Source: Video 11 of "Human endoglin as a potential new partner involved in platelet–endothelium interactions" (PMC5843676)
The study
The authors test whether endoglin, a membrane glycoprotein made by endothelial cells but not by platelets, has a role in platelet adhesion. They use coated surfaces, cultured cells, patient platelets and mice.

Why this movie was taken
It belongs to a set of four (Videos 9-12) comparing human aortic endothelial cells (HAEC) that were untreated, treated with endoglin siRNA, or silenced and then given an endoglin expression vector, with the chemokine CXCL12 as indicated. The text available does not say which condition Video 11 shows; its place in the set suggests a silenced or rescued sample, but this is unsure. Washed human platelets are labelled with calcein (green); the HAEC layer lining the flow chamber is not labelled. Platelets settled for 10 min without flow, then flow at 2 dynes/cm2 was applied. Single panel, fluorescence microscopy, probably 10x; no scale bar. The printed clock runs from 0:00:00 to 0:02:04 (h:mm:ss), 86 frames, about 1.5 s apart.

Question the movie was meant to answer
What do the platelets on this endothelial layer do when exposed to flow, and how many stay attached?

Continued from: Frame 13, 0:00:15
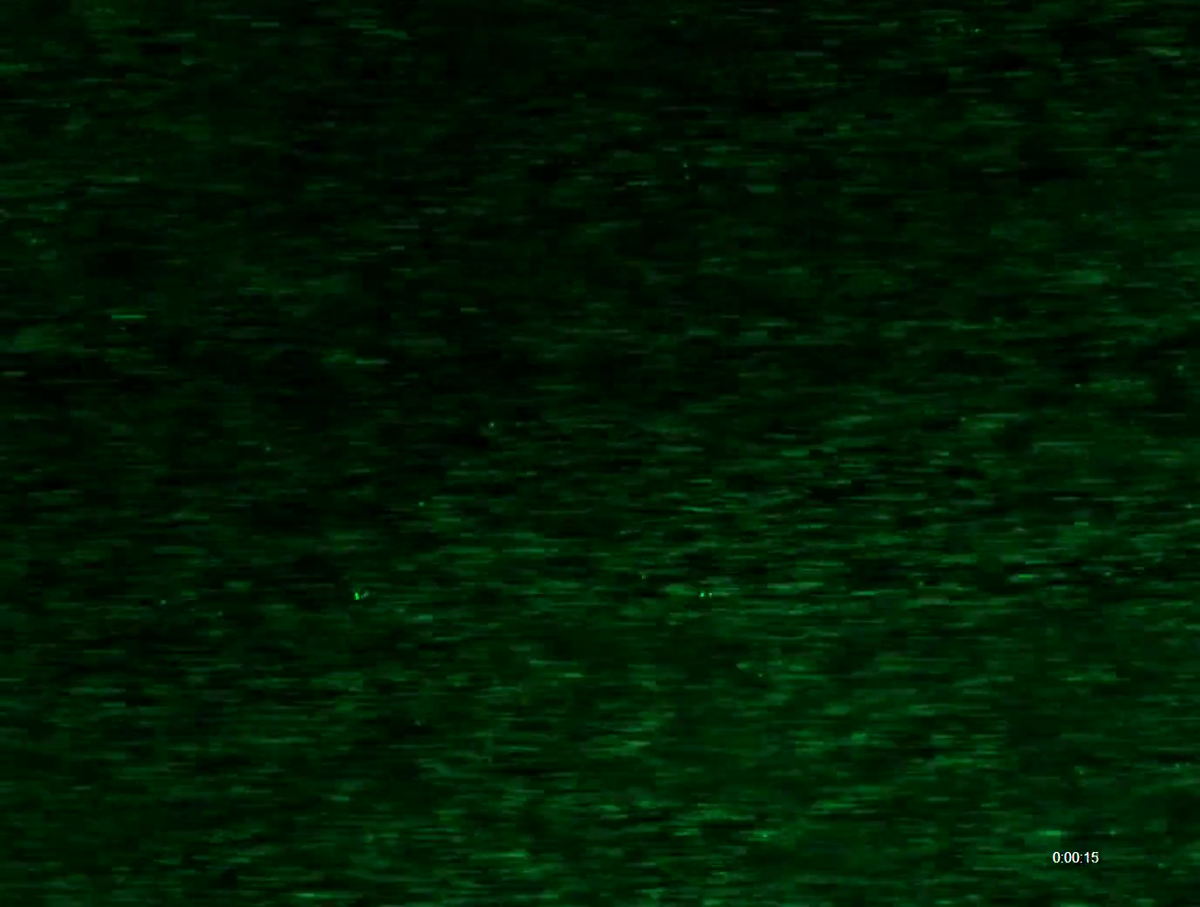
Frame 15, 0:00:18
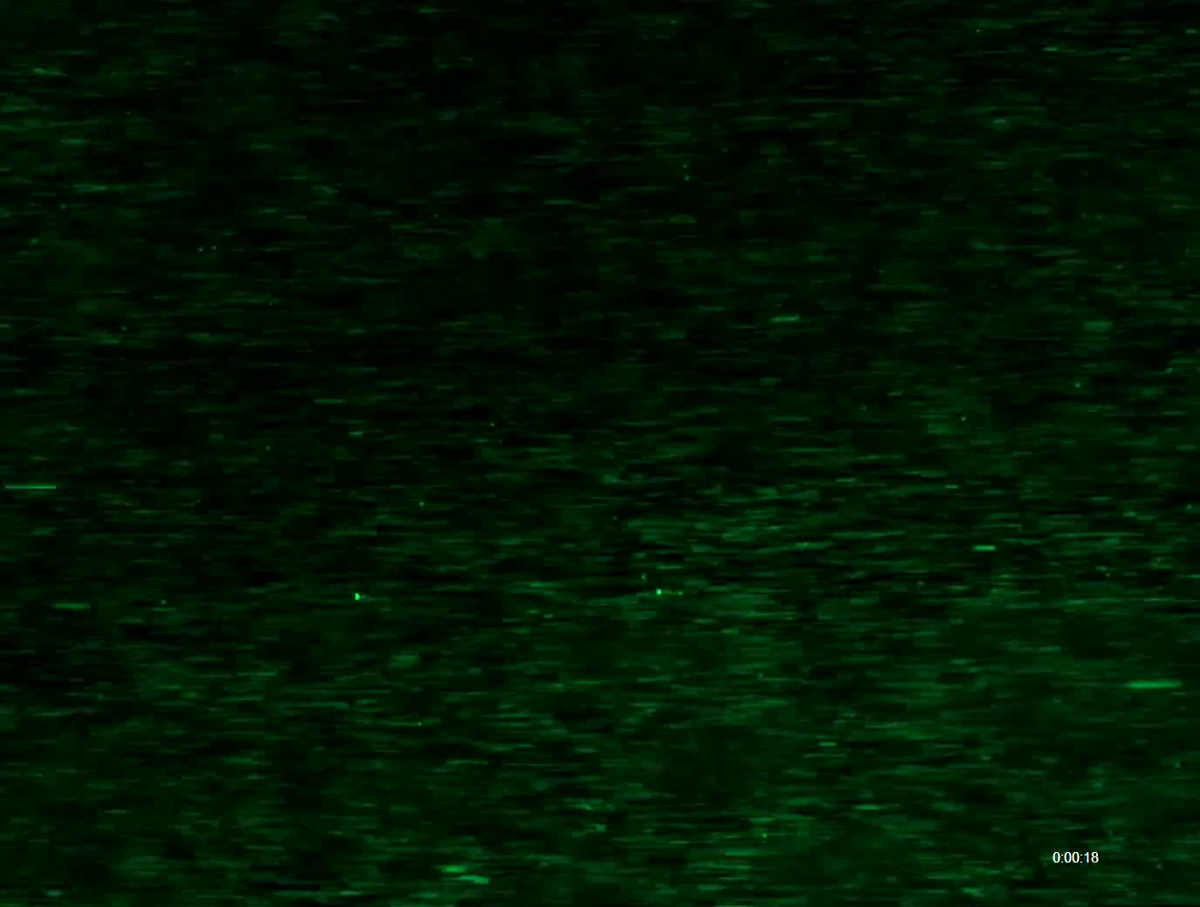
The endothelium did not keep the new platelet pair: both points vanish from their site by 0:00:16, so the hold reported at 0:00:15 lasted only a few seconds. At the same moment a bright, compact point with a fainter companion appears about eight platelet widths away on the same flow line, next to the long-held platelet in the dense traffic, and it is still almost in place at 0:00:18. The pair may have slipped along the surface and been caught again, as happens when a few bonds break and others form before integrins can lock the platelet down. It could equally have washed away while another platelet or small clump was captured.

At the edge of the field, a platelet that arrived by 0:00:15 has kept its place, so some catches do last beyond the first seconds. The original cluster still holds, though its side member is fainter, and most scattered singles remain. Elsewhere two faint, sharp points appear together, a capture candidate that must persist. Several bright streaks come from passing platelets or clumps. Contact under flow therefore looks frequently reversible here.

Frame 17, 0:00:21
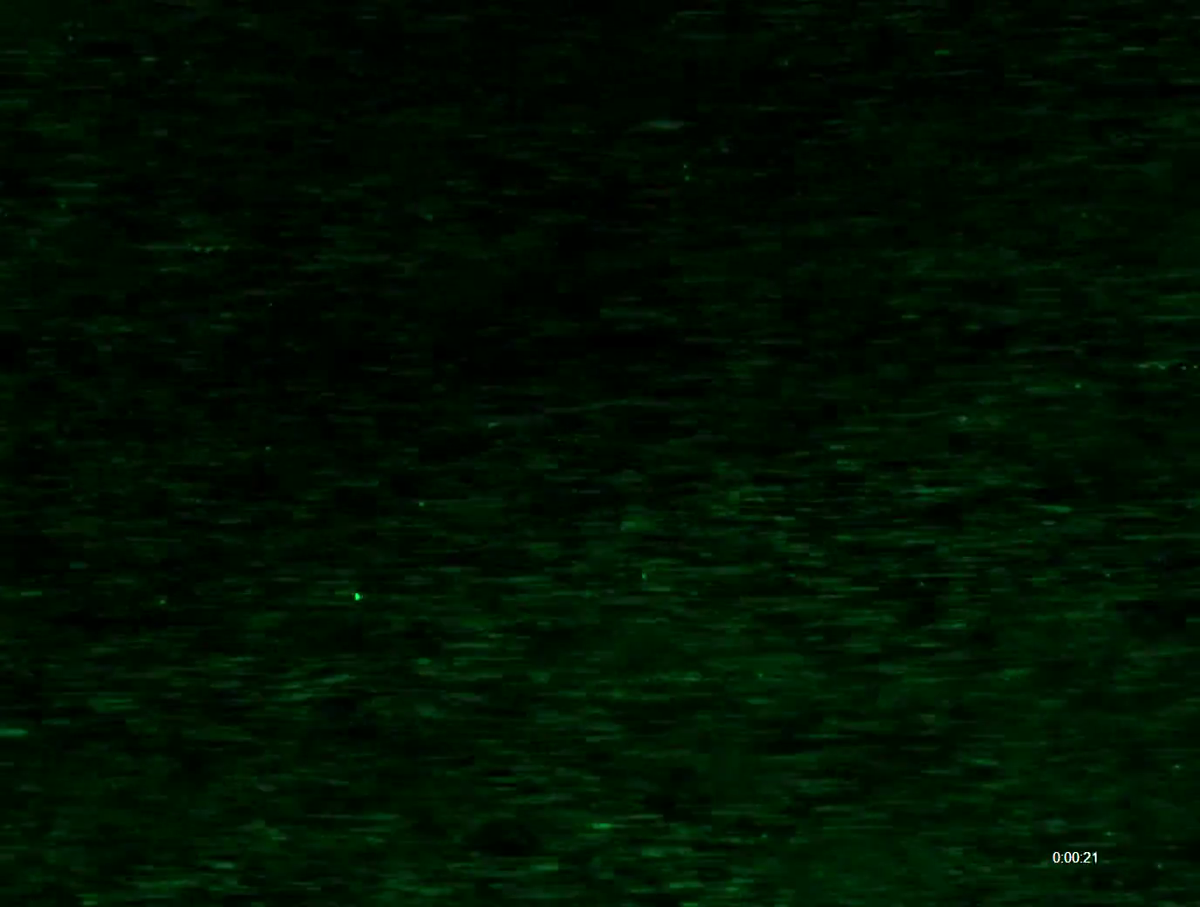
The endothelium loses one catch but is holding platelets in a new way. The bright point beside the long-held platelet in the dense traffic is gone by 0:00:19, so it too was held only for seconds, while its long-held neighbour stays.

The two faint points flagged at 0:00:18 have become a short row of three sharp points along the flow. A similar row now lies at the edge of the field, built behind the platelet first seen there at 0:00:10. Between 0:00:19 and 0:00:21 the members of that second row shift together by about two platelet widths and keep their spacing, so they move as if linked. Flow-aligned beads like these resemble platelets on von Willebrand factor strings, which activated endothelium releases and anchors and which recruit platelets [PMC8652131] through GPIb. That would also fit the earlier lined-up pair that vanished, as strings can slip or break. The factor remains a guess, since nothing labels it and a clump drawn out by drag could look similar.

The original cluster now looks nearly like a single bright point, its side member released or faint. Most scattered singles hold. Travelling platelets look dimmer, with similar streak lengths.

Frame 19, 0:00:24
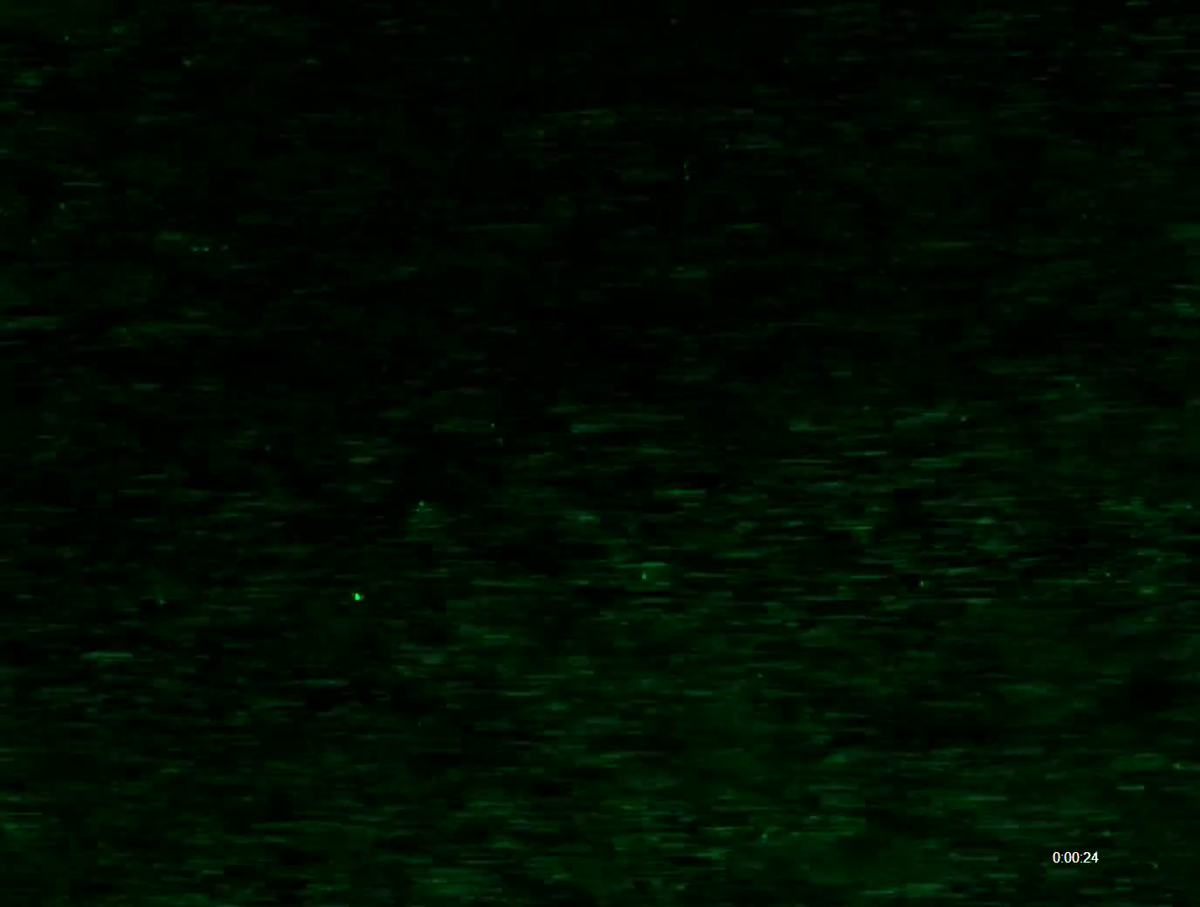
The endothelium keeps one of the two beaded rows of platelets and loses the other. The row that grew from the two faint points stays as separate sharp points for these three seconds, creeping by no more than about half a platelet width. This fits several platelets tethered along a flow-aligned line. Von Willebrand factor strings remain a guess, since a small clump drawn out by drag could look similar. The row at the field's edge is gone by 0:00:22. Its leading platelet had held and crept for about 11 seconds, so the later shift of the whole row was probably its last anchorage giving way.

The original cluster's side member is visible again at 0:00:24, so it was probably too faint or turned out of view at 0:00:21, not released. Most scattered singles also hold, and some in the dense traffic stand out better as the calcein haze fades, either because fewer platelets are suspended or because weak signal is being lost. Travelling platelets still greatly outnumber held ones, and no new arrest is convincing.

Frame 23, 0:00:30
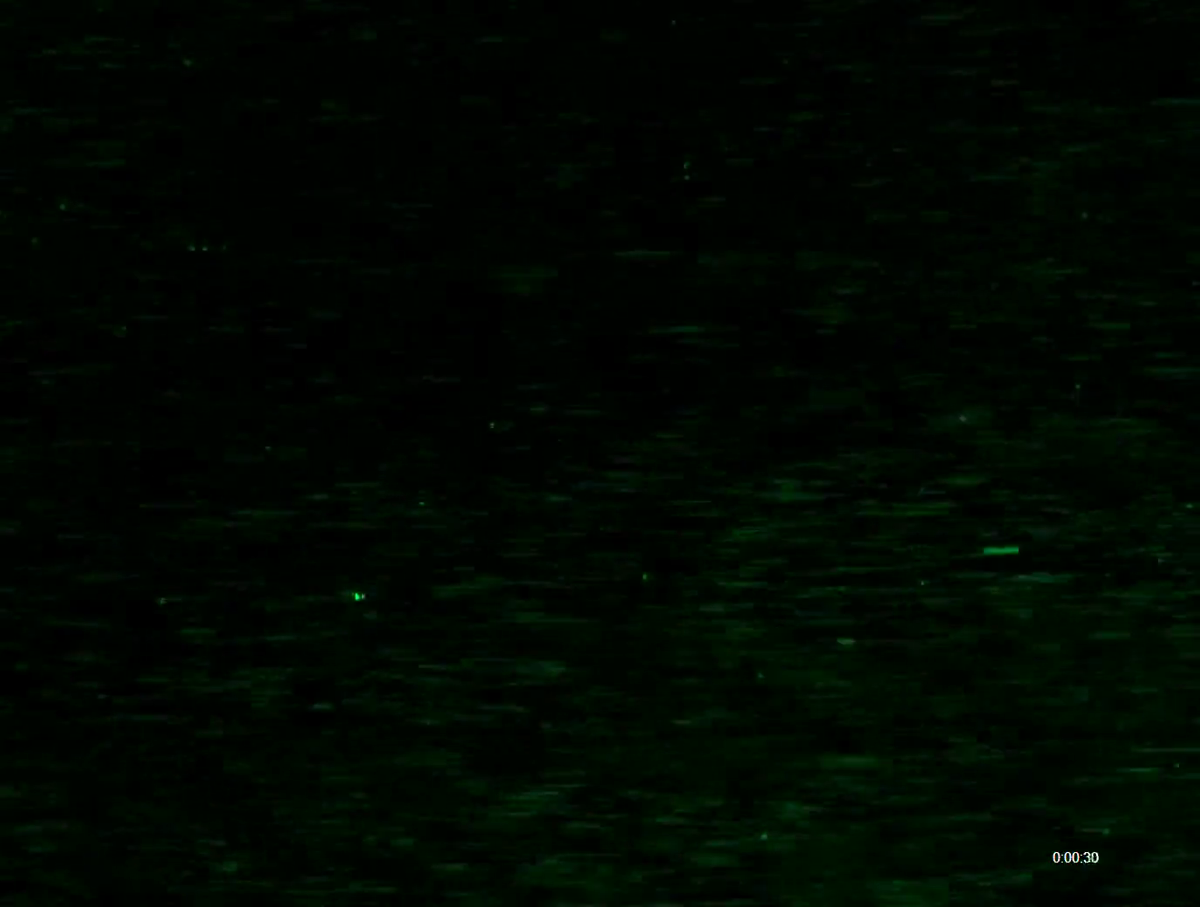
The attached platelet population holds while the faint signal of the travelling one fades over the endothelium. Streaks and calcein haze weaken across the field over these six seconds, but the held platelets stay about as bright, so bleaching or loss of focus is unlikely. A sparser suspension would look like this, as would washout of platelets that settled without flow but never bonded. So would loss of the weakest signal alone, which leaves bright fixed cells visible, so these frames do not show how many platelets are passing.

The original cluster, the singles in the dense traffic and most other scattered platelets keep their positions throughout. The cluster's side member is more distinct, perhaps turned by drag on its bonds. The beaded row also persists, creeping less than one platelet width along the flow axis with one end point faint, so this tether has lasted about twelve seconds, longer than the earlier pair. The survivors' bonds are therefore durable on this scale, whichever receptors form them.

A bright, thick streak at 0:00:30 is probably a small clump passing; it is still moving. No new capture is convincing.

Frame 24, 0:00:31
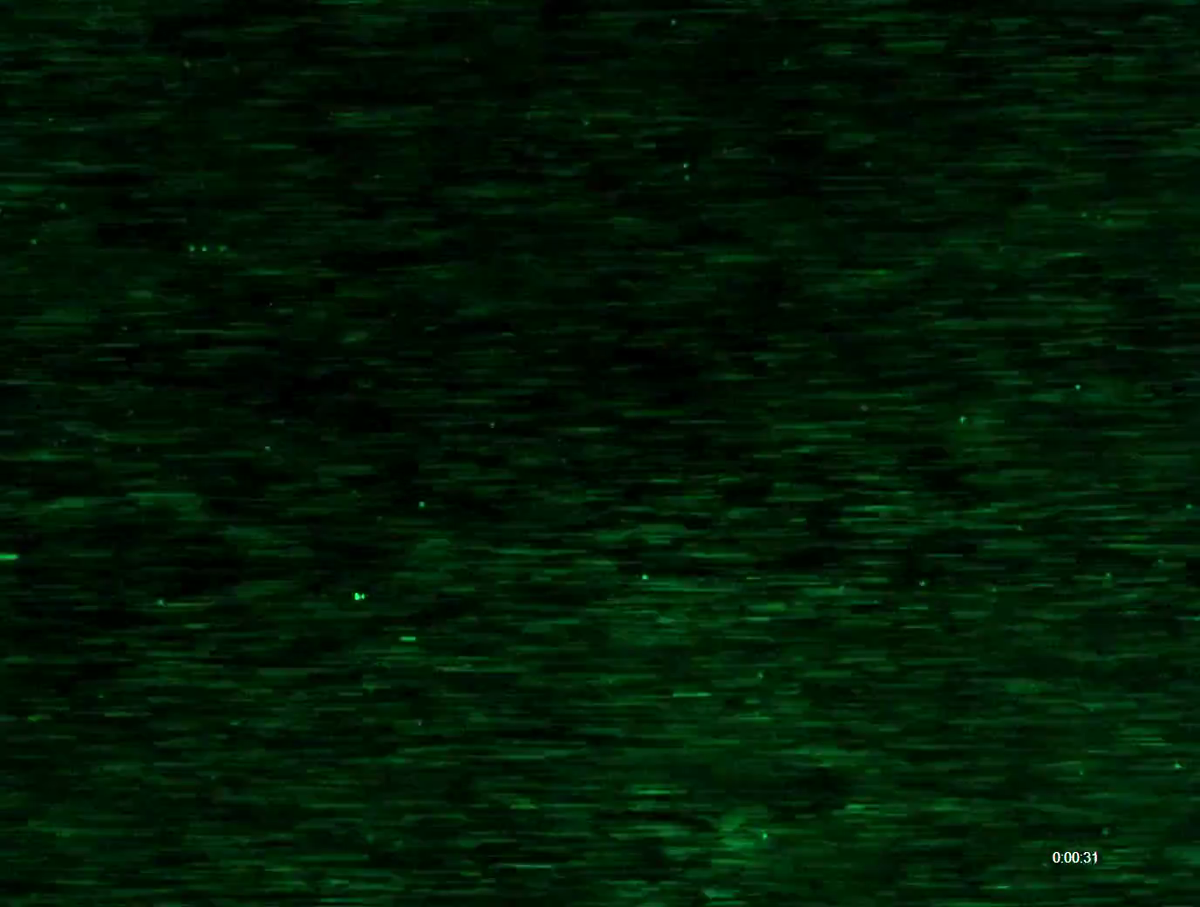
The traffic of platelets over the endothelium is as dense as before the fading. Dense streaks return across the whole field within about 1.5 seconds, while attached platelets brighten to nearly twice their former level and the faint outer member of the beaded row sharpens. Because held and moving cells regain signal together, the earlier fading was probably largely lost faint signal in the video. A fresh wave of platelets could also fill the field this fast, but would not by itself brighten platelets already attached.

The attached population barely changes. The original cluster keeps its side member, and most scattered singles stay put in the flow. All three beads of the row remain, two close together and the third farther off, so this tethered row has now lasted about 13 seconds with no visible loss of a member. The thick, bright streak has left its place, as expected for a passing clump. Many platelets thus still pass the endothelium without binding, and no new arrest is convincing.

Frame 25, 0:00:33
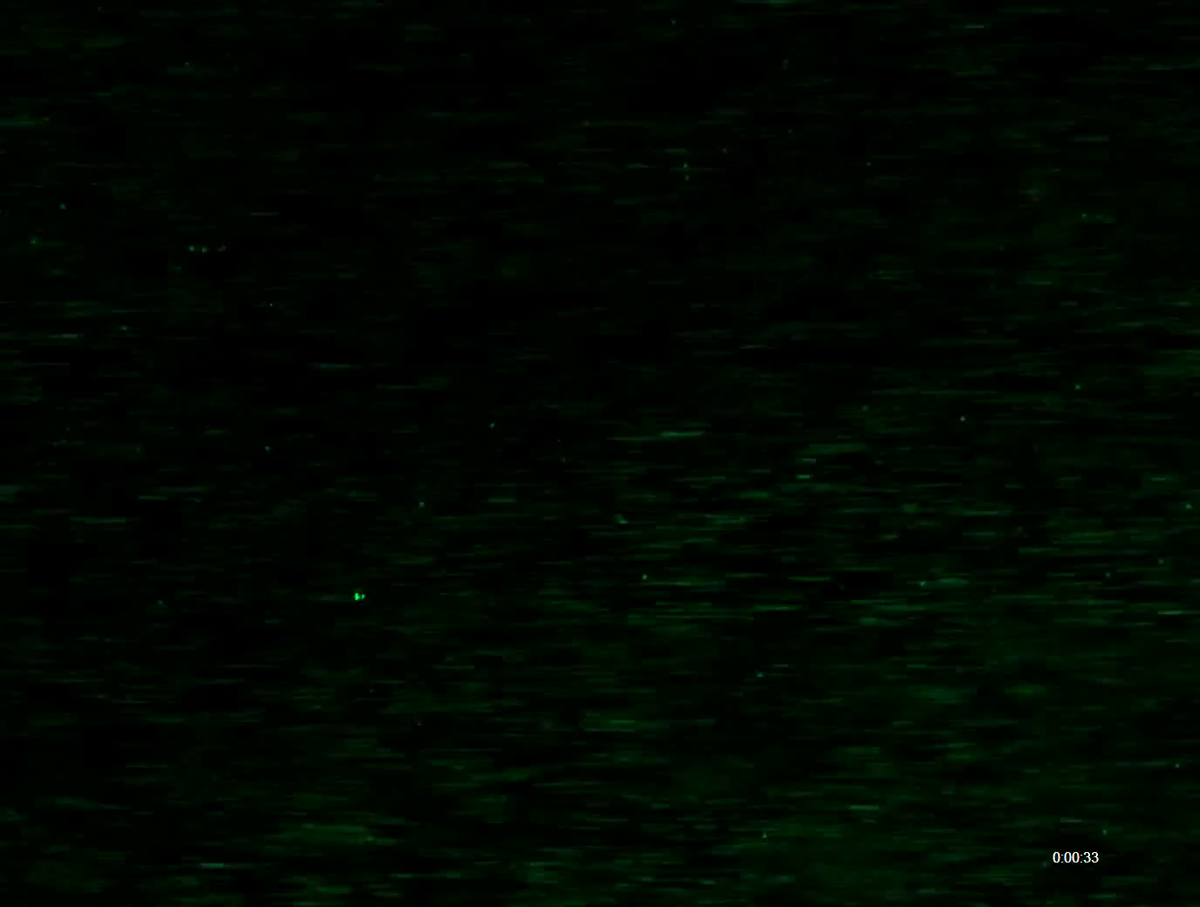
The attached platelets keep their hold while the travelling ones appear to fade again, and this is unlikely to be a real washout. Within about 1.5 seconds the streaks and calcein haze dim across the whole field, but many held platelets dim too, including the beaded row. A shared loss in cells that have not moved points to fluctuating image signal, as suspected at 0:00:31, so the number of passing platelets cannot be judged from this brightness. Some real thinning of the suspension remains possible.

The original cluster, the beaded row and most scattered singles stay in place. The row has now lasted about 15 seconds, so its bonds clearly outlive those of the earlier pair. Bright, short streaks from 0:00:31 have gone, as expected for passing platelets or clumps.

One compact, slightly smeared point appears upstream or downstream of the singles in the dense traffic. This platelet may be slowing on its first bonds, but it must persist to count as captured.

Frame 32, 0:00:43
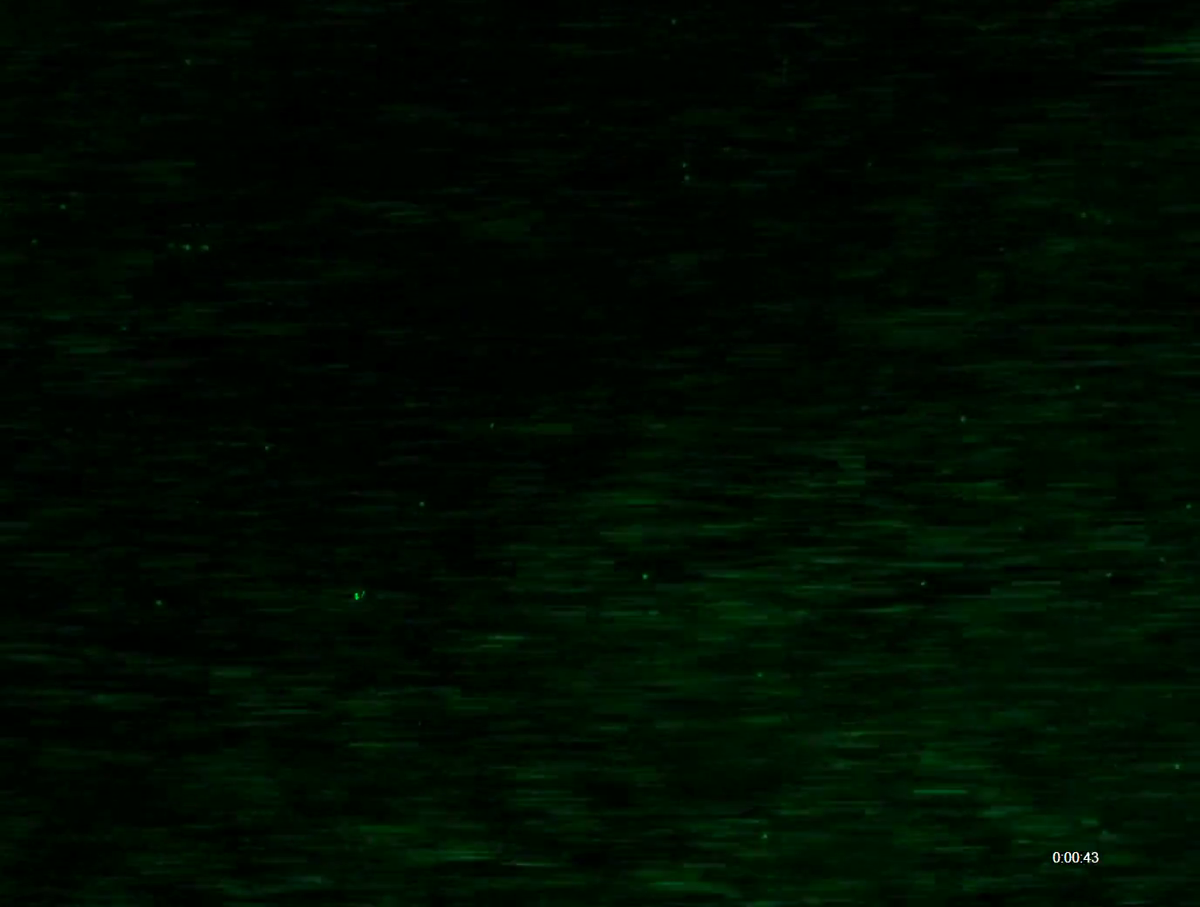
The attached platelets keep resisting the flow over these ten seconds, but the beaded row slips along the surface without letting go. It creeps along the flow axis until about 0:00:39. By 0:00:40 all its points have shifted the same way by about two platelet widths, and they creep further to 0:00:43. Three beads with similar spacing precede and follow the jump, so one tether sliding or partly letting go is likelier than one platelet lost at one end and another gained at the other. The foremost bead looks faint just after the jump. Neighbouring held platelets do not shift, so the field itself is stable, and the slip marks a probable downstream direction.

The slightly smeared candidate from 0:00:33 is gone by 0:00:34, so it was not captured. The original cluster and most scattered singles, including those in the dense traffic, remain, as does the platelet caught at the field's edge by 0:00:15. The cluster's side member now looks drawn out and tilted, perhaps pivoting on its bonds under drag, and the cluster as a whole is dimmer.

Streaks look somewhat longer and softer and calcein haze thickens, perhaps from more platelets above the focal plane, where flow is faster; they add nothing to the attached population.

